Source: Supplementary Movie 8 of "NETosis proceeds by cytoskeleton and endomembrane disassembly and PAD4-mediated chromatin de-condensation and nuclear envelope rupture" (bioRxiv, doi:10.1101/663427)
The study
The authors film human and mouse blood neutrophils and differentiated HL-60 neutrophil-like cells (dHL-60) by high-resolution time-lapse microscopy after stimulating NETosis, to describe the cellular events and test the role of the enzyme PAD4.

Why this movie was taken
It is part of the description of the cytoskeleton in dHL-60 cells stimulated with 4 µM ionomycin. Three columns show different cells; top row DIC, bottom row spinning-disk confocal fluorescence (greyscale). Left: F-tractin-mApple (actin filaments). Middle: vimentin-mEmerald (vimentin intermediate filaments). Right: microtubule-binding domain of ensconsin fused to eGFP (microtubules). Focal plane is the coverslip surface (Z = 0 µm). Frames every 15 s (F-tractin) or 1 min (vimentin, ensconsin). Each column has its own clock (min:s), with zero at plasma membrane vesiculation, so columns are not synchronous. The caption says ionomycin is added when its label appears; the label is already present in the first frame at left and right. Scale bars 5 µm.

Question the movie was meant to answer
Do actin filaments, vimentin filaments and microtubules change after ionomycin, and if so how and when?

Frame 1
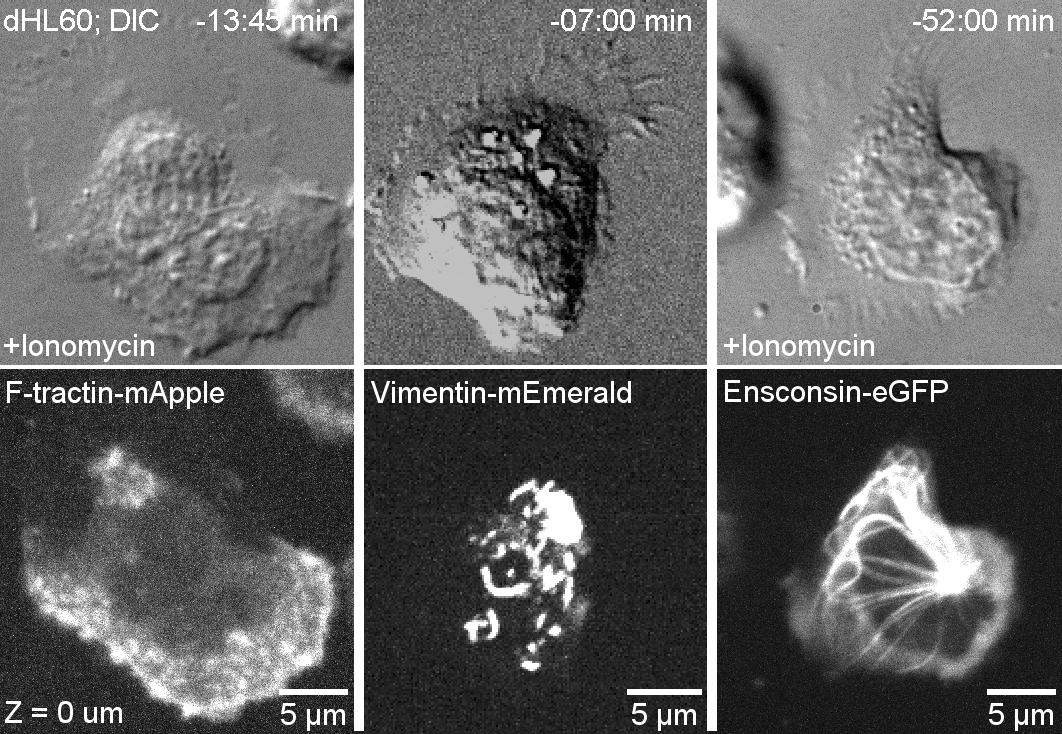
These neutrophil-like dHL-60 cells are still intact, spread and polarized, with all three filament systems assembled. Normally, actin polymerization pushes the leading edge forward and, with myosin, tensions the cortex. Microtubules grow from the centrosome to organize traffic and polarity, and vimentin forms a tougher, slower-turning network, usually around the nucleus.

In the first cell, F-tractin marks dense actin along a broad, ruffled margin, probably a lamellipodium, and in a small patch at the opposite end that may be the rear. Vimentin in the second cell forms short, curved bundles and one large aggregate, probably beside the nucleus; fine processes around this cell in DIC look like retraction fibres. In the third, ensconsin shows microtubules fanning from a single focus, the presumed centrosome, and curving along the cell margin, with dark gaps between them where the nucleus may lie.

Ionomycin carries calcium across membranes. In other work, high calcium activates PAD4, which citrullinates histones and other proteins, as well as actin-severing proteins and proteases such as calpain. The experiment asks whether these networks come apart before the membrane vesiculates at each cell's time zero. The actin and microtubule cells already carry the ionomycin label, so these are not certain to be untreated baselines; the vimentin cell is still unlabelled.

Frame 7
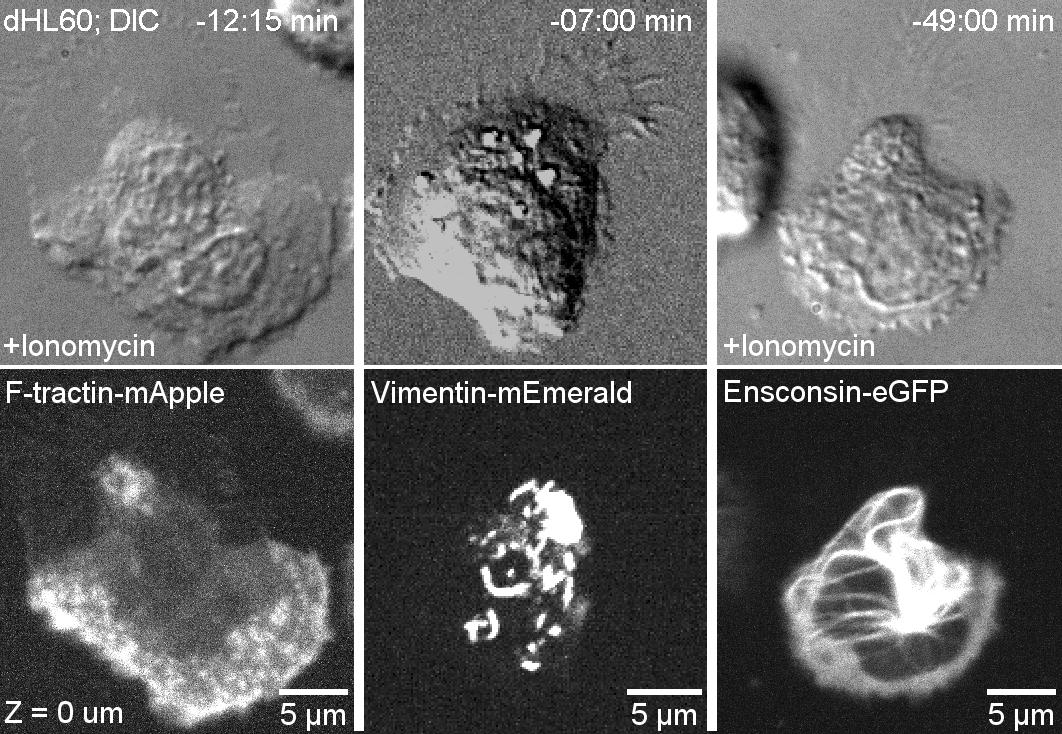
The microtubule cell is still remodelling as a living, motile cell, with no sign of filament loss. Over three minutes its pointed end pulls in by a few micrometres while the opposite margin spreads slightly, so the cell becomes more compact. Microtubules loop into the shrinking end, and the presumed centrosome shifts roughly 4 µm as the array swings with it. The looping suggests that microtubules are being bent as the cortex contracts around them, probably with help from motors pulling on the array. In migrating neutrophils, microtubules tend to gather toward the rear, so the pointed end is probably a retracting tail and the microtubule-poor rim a lamella.

The actin cell, over only 90 seconds, keeps its dense F-tractin margin. The small patch at its other end becomes more ring-like, a local rearrangement rather than disassembly. If ionomycin is already acting, neither network has yet come apart. The vimentin cell's clock has not advanced, so its unchanged filaments say nothing about stability.

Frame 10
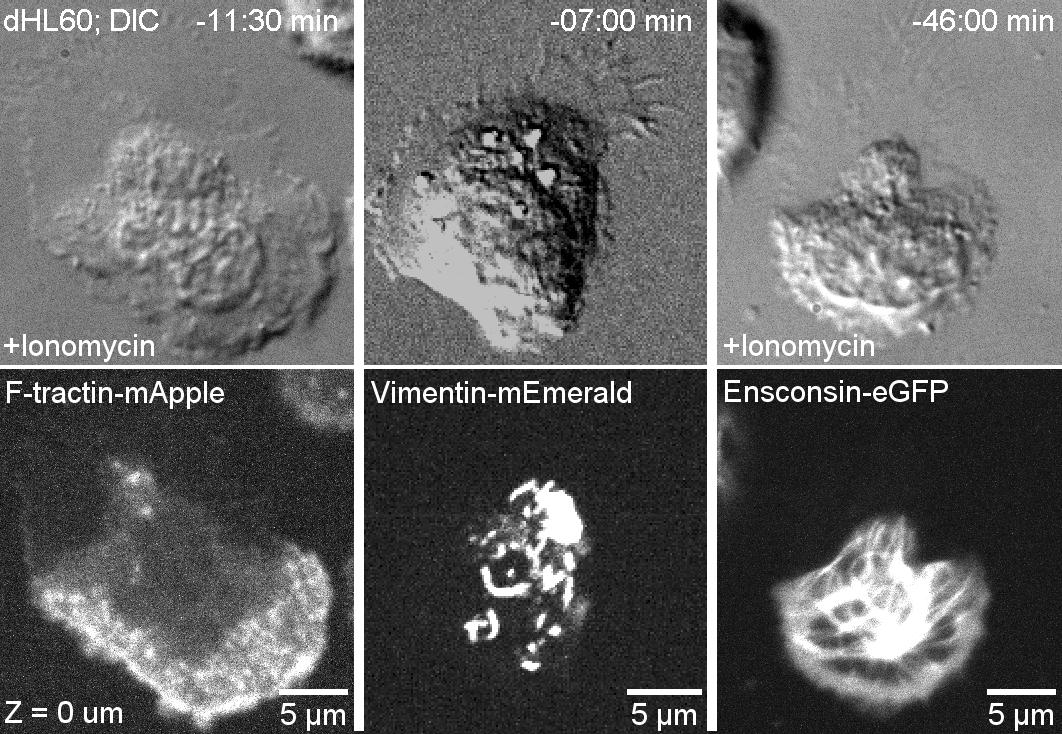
The microtubule cell is still reorganizing an assembled array, 46 minutes before its membrane vesiculates. Its presumed tail shortens further, and the thick looped bundles there give way to finer, straighter microtubules fanning into the stub. Bent microtubules have probably slid or straightened, or shrunk and been replaced; a minute between frames is too long to tell. Microtubules also spread across the large dark gap beside the presumed centrosome, breaking it into small openings. If the nucleus lies there, they are probably passing beneath it, although a slight focus change could contribute. None of this is the net loss expected of disassembly.

In the actin cell, the small F-tractin patch opposite the broad margin shrinks from a ring to a few spots within 45 seconds, while the margin stays rich in filaments. That is probably local turnover or loss of a contact with the coverslip, and too limited to call cortical breakdown. The nuclear-looking contour in DIC blurs, but focus could explain that. The vimentin clock has still not advanced.

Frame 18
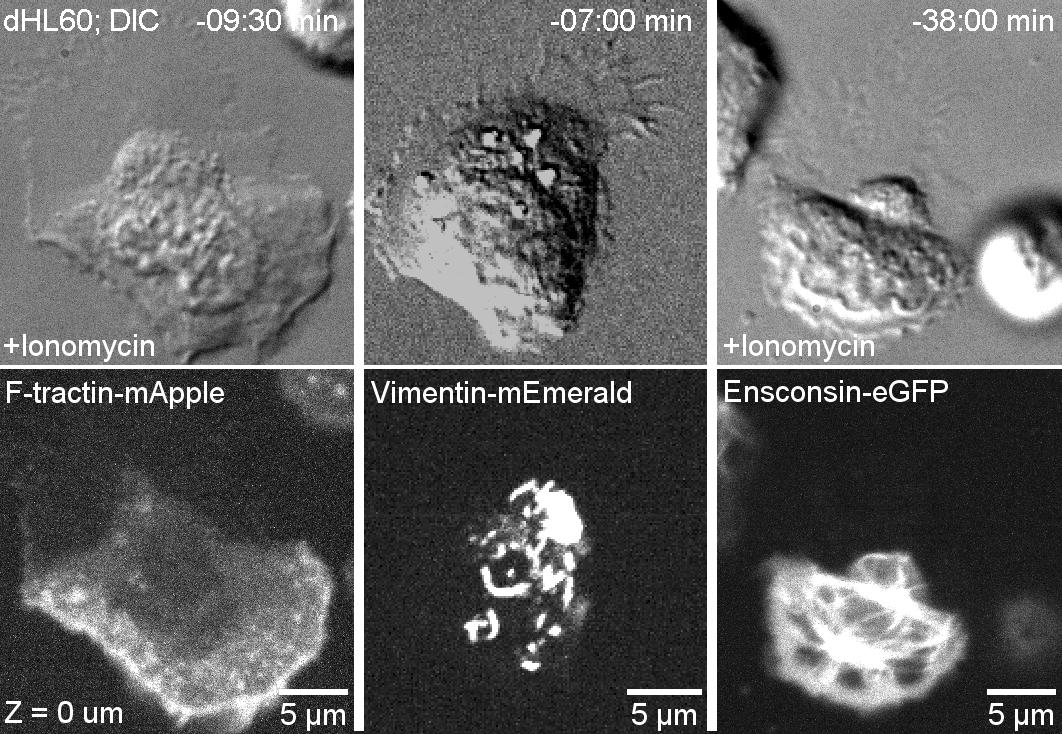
The actin cell now begins to lose organized actin, gradually. Over two minutes the densest F-tractin in the presumed lamella shrinks by about a quarter (roughly 66 to 48 µm²) while the haze over the cell interior holds steady, so the filaments are thinning. The lamella still carries a broad, speckled band along its whole edge, however, and keeps its crisp DIC margin, so the actin network remains assembled. Calcium-driven severing, for example by gelsolin or cofilin, together with reduced new assembly could explain a slow decline like this; bleaching may contribute but would dim the interior too. The small patch opposite briefly re-forms a ring before fading, so its earlier shrinkage was local turnover.

The microtubule cell keeps an assembled array. Its presumed tail rounds into a smooth lobe, initially with few distinct microtubules, and a thick bundle settles across its base as the presumed centrosome shifts about 3 µm. This looks like continued remodelling, probably driven by contraction. The vimentin clock has not advanced.

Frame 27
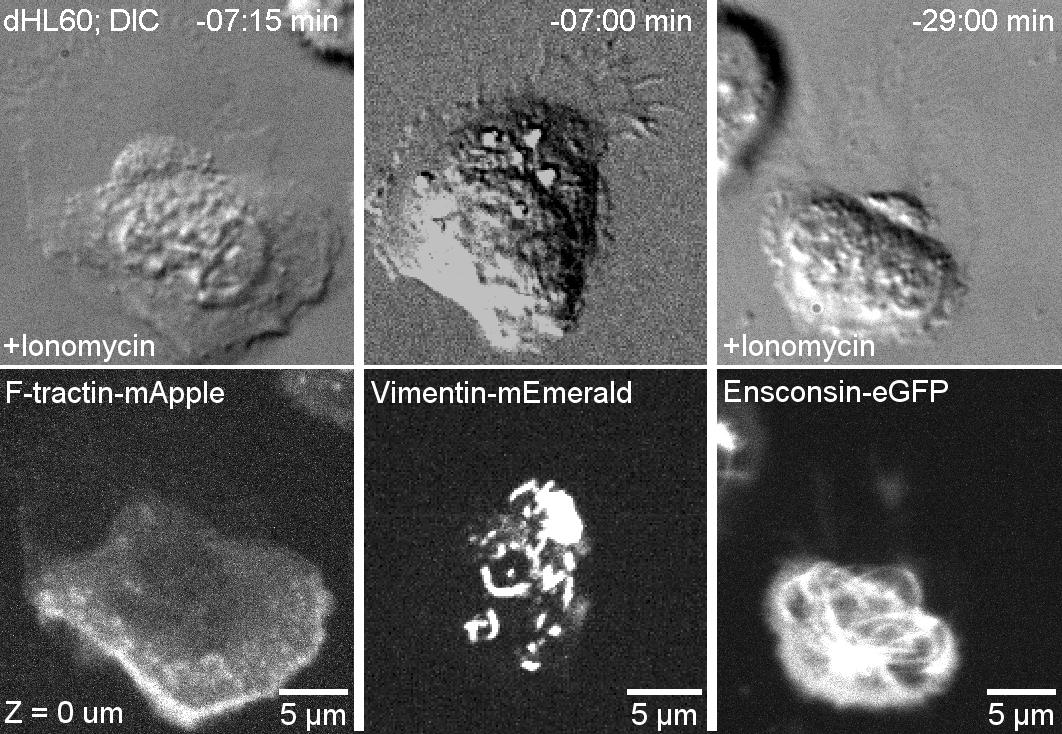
The actin cell keeps dismantling its lamellar actin at an undiminished pace. Over these 135 seconds the densest F-tractin shrinks from about 48 to 28 µm², as the speckled band inside the edge thins and leaves haze with a bright rim from the left corner along the lower margin. The thin sheet keeps most of its outline in DIC, so the remaining cortex and adhesion probably still hold it open. The haze could be short filaments, unbound reporter or both.

The microtubule cell keeps its polymer while changing its layout over nine minutes. Fairly straight bundles radiating from the presumed centrosome give way to tightly curved loops within a slightly more compact outline, and the presumed tail lobe flattens. Long microtubules confined by a shrinking cell would buckle and curl this way, so contraction remains the simplest explanation.

A neighbour at the field edge swaps a faint fan of microtubules for one intense focus in haze. It may be losing its array, but rounding or movement could bring its centrosome into view. The vimentin clock has not advanced.

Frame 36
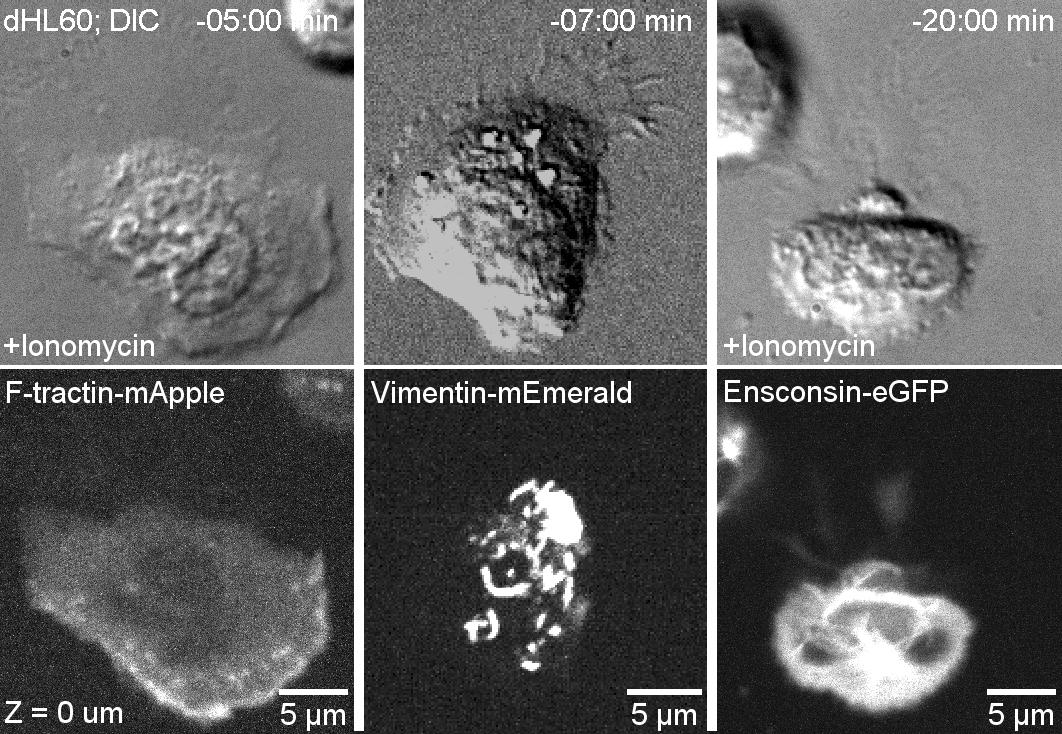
The actin cell thins its remaining organized actin further. Over 135 seconds the densest F-tractin drops from about 28 to 12 µm², mainly as the bright left corner and the band inside the margin fade, but a narrow rim still runs continuously along the lower and right margin with scattered speckles behind it. Haze spreads more evenly into the upper left, around a dark central oval that is probably the nucleus. In DIC the small bulge on the cell body flattens, while the thin sheet keeps its outline. A weakened cortex could let the cell body slump this way, without the membrane having vesiculated.

The microtubule cell still has its filaments at -20 min but is clearing them from particular regions. The curled loops on one side give way within about two minutes to a lasting dark pocket; a second pocket opposite comes and goes. Both now coincide with rounded DIC contours, so nuclear lobes or large vacuoles may be pushing microtubules aside. A thick bundle arches across the base of the small lobe, and haze fills more of the periphery, possibly early polymer loss or crowding beyond resolution. The vimentin clock has not advanced.

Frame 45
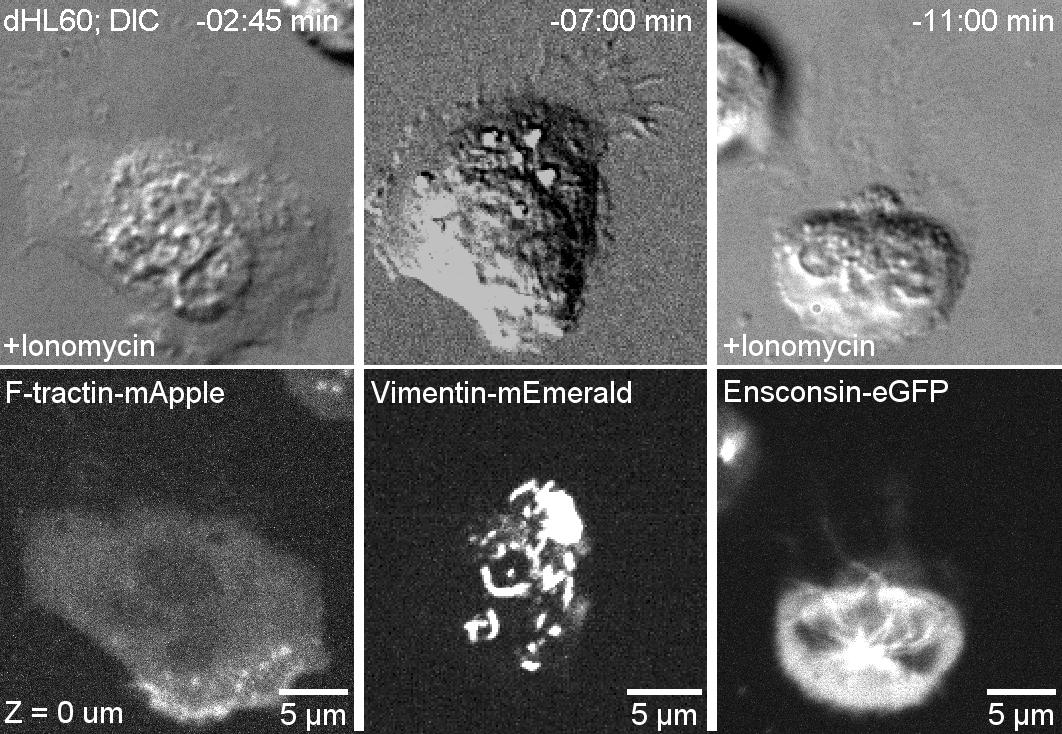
The actin cell has now lost most of its organized actin, still almost three minutes before its membrane vesiculates. F-tractin fades from the left and right margins, leaving haze around the presumed nucleus and a shrinking but still bright band of speckles along the bottom edge, perhaps the last adhesions or folded cortex. The lower-left margin draws in slightly, and in DIC the sheet's crisp edge becomes faint while a rounded contour in the cell body, possibly a nuclear lobe, stands out more. The sheet is probably thinning as its support disappears.

The microtubule cell instead shows a clear radial aster at -11 min. Within about three minutes the thick bundle across the lobe's base thins, and fine microtubules then spread from one central focus, probably the centrosome. Both dark pockets now persist over rounded DIC contours, strengthening the nuclear-lobe reading. The resolved filaments argue against substantial polymer loss so far, despite the peripheral haze. The vimentin clock has not advanced.

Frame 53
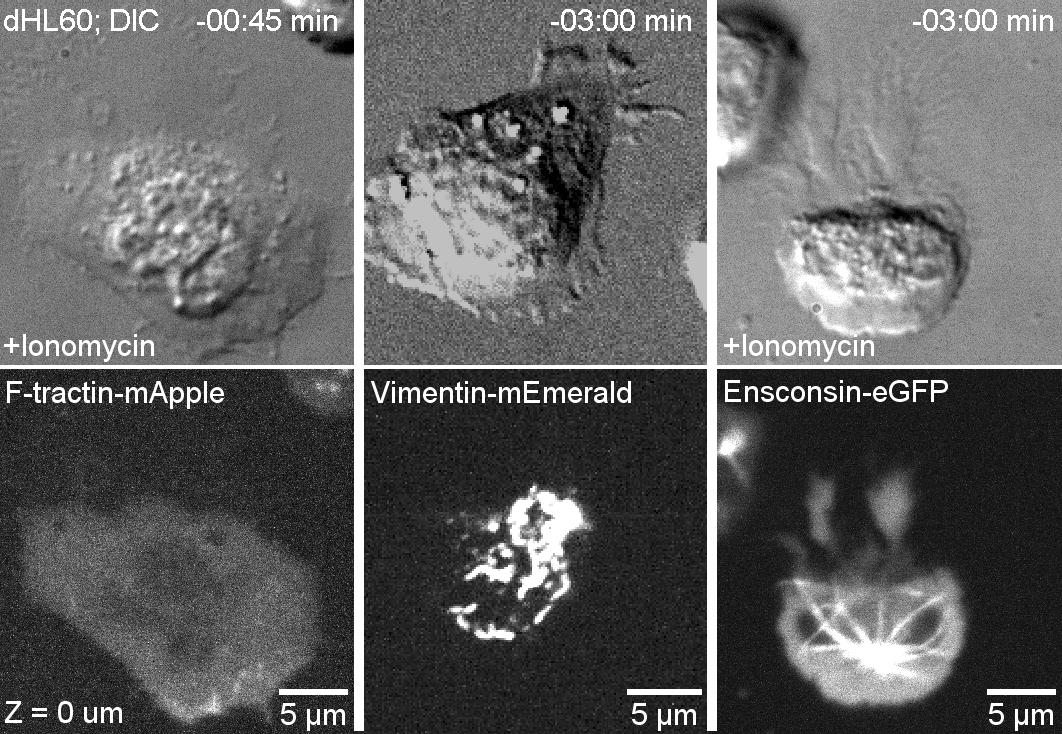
The vimentin cell is finally informative: over four minutes it behaves as a motile cell with a rearranging but intact network. Its narrow end retracts while thin sheets appear at the opposite side, and scattered vimentin bundles become longer curved strands along the retracting margin as the large aggregate opens. Short pieces are probably being carried or joined together, though filaments may also be moving into focus. Without an ionomycin label, this is baseline remodelling.

In the actin cell, the last F-tractin speckles shrink to a small patch by -00:45, and the lower-right margin turns ragged and draws in. Organized actin is therefore almost gone before vesiculation.

The microtubule cell's aster shortens and then extends again. At -06:00 only a few short rays leave the centrosome, yet by -03:00 straight, sharp bundles reach past the nuclear-looking pockets to the margin, while the ensconsin haze fades by about a sixth. Microtubules have probably regrown or joined into bundles, taking reporter from the haze, although a focus change could contribute. Its small lobe flattens, while fluctuating ensconsin-positive patches without clear filaments extend beyond the body, probably thin protrusions containing unbound reporter.

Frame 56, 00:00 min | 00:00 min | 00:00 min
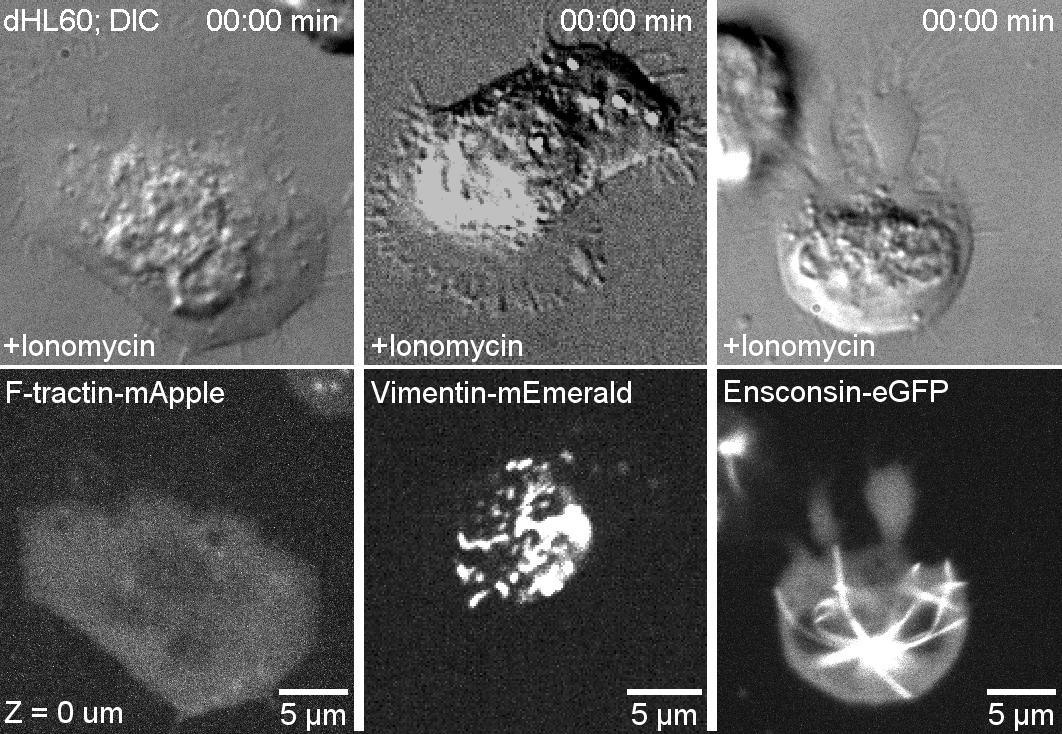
At their time zeros, the three filament systems are in very different states. The actin cell has lost its last F-tractin speckles within 45 seconds, leaving only haze. Its ragged lower-right margin smooths and spreads again, so membrane freed from its cortex is probably swelling or relaxing rather than being pulled in.

Ionomycin first appears in the vimentin cell at -02:00. The cell throws out a broad lobe, then pulls its opposite margin inward, leaving an arc of retraction fibres. Its curved vimentin strands give way to short pieces in the first treated frame, then gather slightly beside the aggregate. The network is rearranging, not dissolving, although focus shifts could contribute. This cell reaches time zero about two minutes after ionomycin, against at least 52 for the microtubule cell.

Microtubule bundles lengthen and thicken over these three minutes, several now reaching the margin, while the cytoplasmic ensconsin haze falls by about a quarter. Reporter is therefore gathering on the bundles rather than being released, which argues against net disassembly, though fine microtubules outside the bundles may have been lost. The cell body rounds and its nuclear-looking lobes sharpen. Shed vesicles are not clearly resolved.

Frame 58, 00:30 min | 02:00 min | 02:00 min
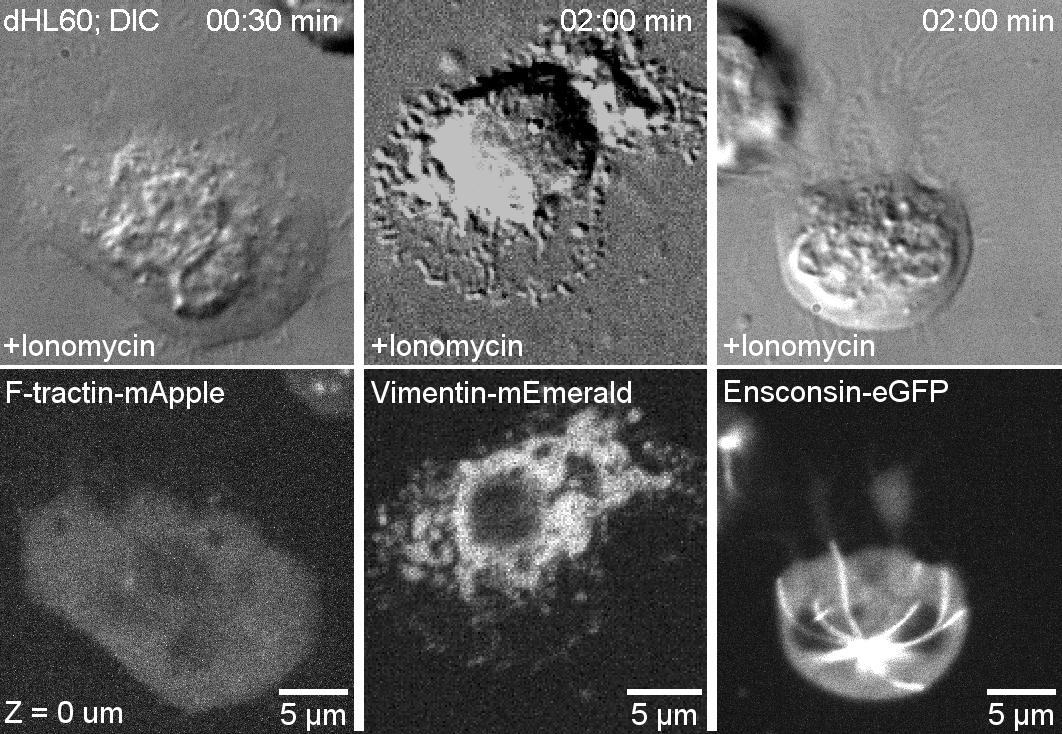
The vimentin cell loses its filament network abruptly. Within one minute of time zero, its bright bundles and most of the aggregate give way to a haze around a dark oval, probably the nucleus, and round vacuole-like holes. The haze also fills the broad lobe, where no vimentin was resolved before, so vimentin has become mobile: probably subunits or pieces too short to resolve. The dark background is unchanged, so this is not a display change. PAD citrullination or calpain cleavage could do this, but the movie reports neither. By 02:00 the haze draws toward the nucleus, leaving small rings and beads at the edge as the DIC margin becomes beaded: the membrane is vesiculating and enclosing vimentin-containing cytoplasm.

The microtubule cell loses several short bundles on one side within a minute, but a centrosomal aster persists at 02:00, so its array outlasts vesiculation onset. The body rounds while its outlying ensconsin patches dim in place, probably because these thin sheets flatten or drain.

Over 30 seconds, the actin cell rounds a corner but rebuilds no filaments, and the coarse DIC texture in its nuclear lobes begins to soften.

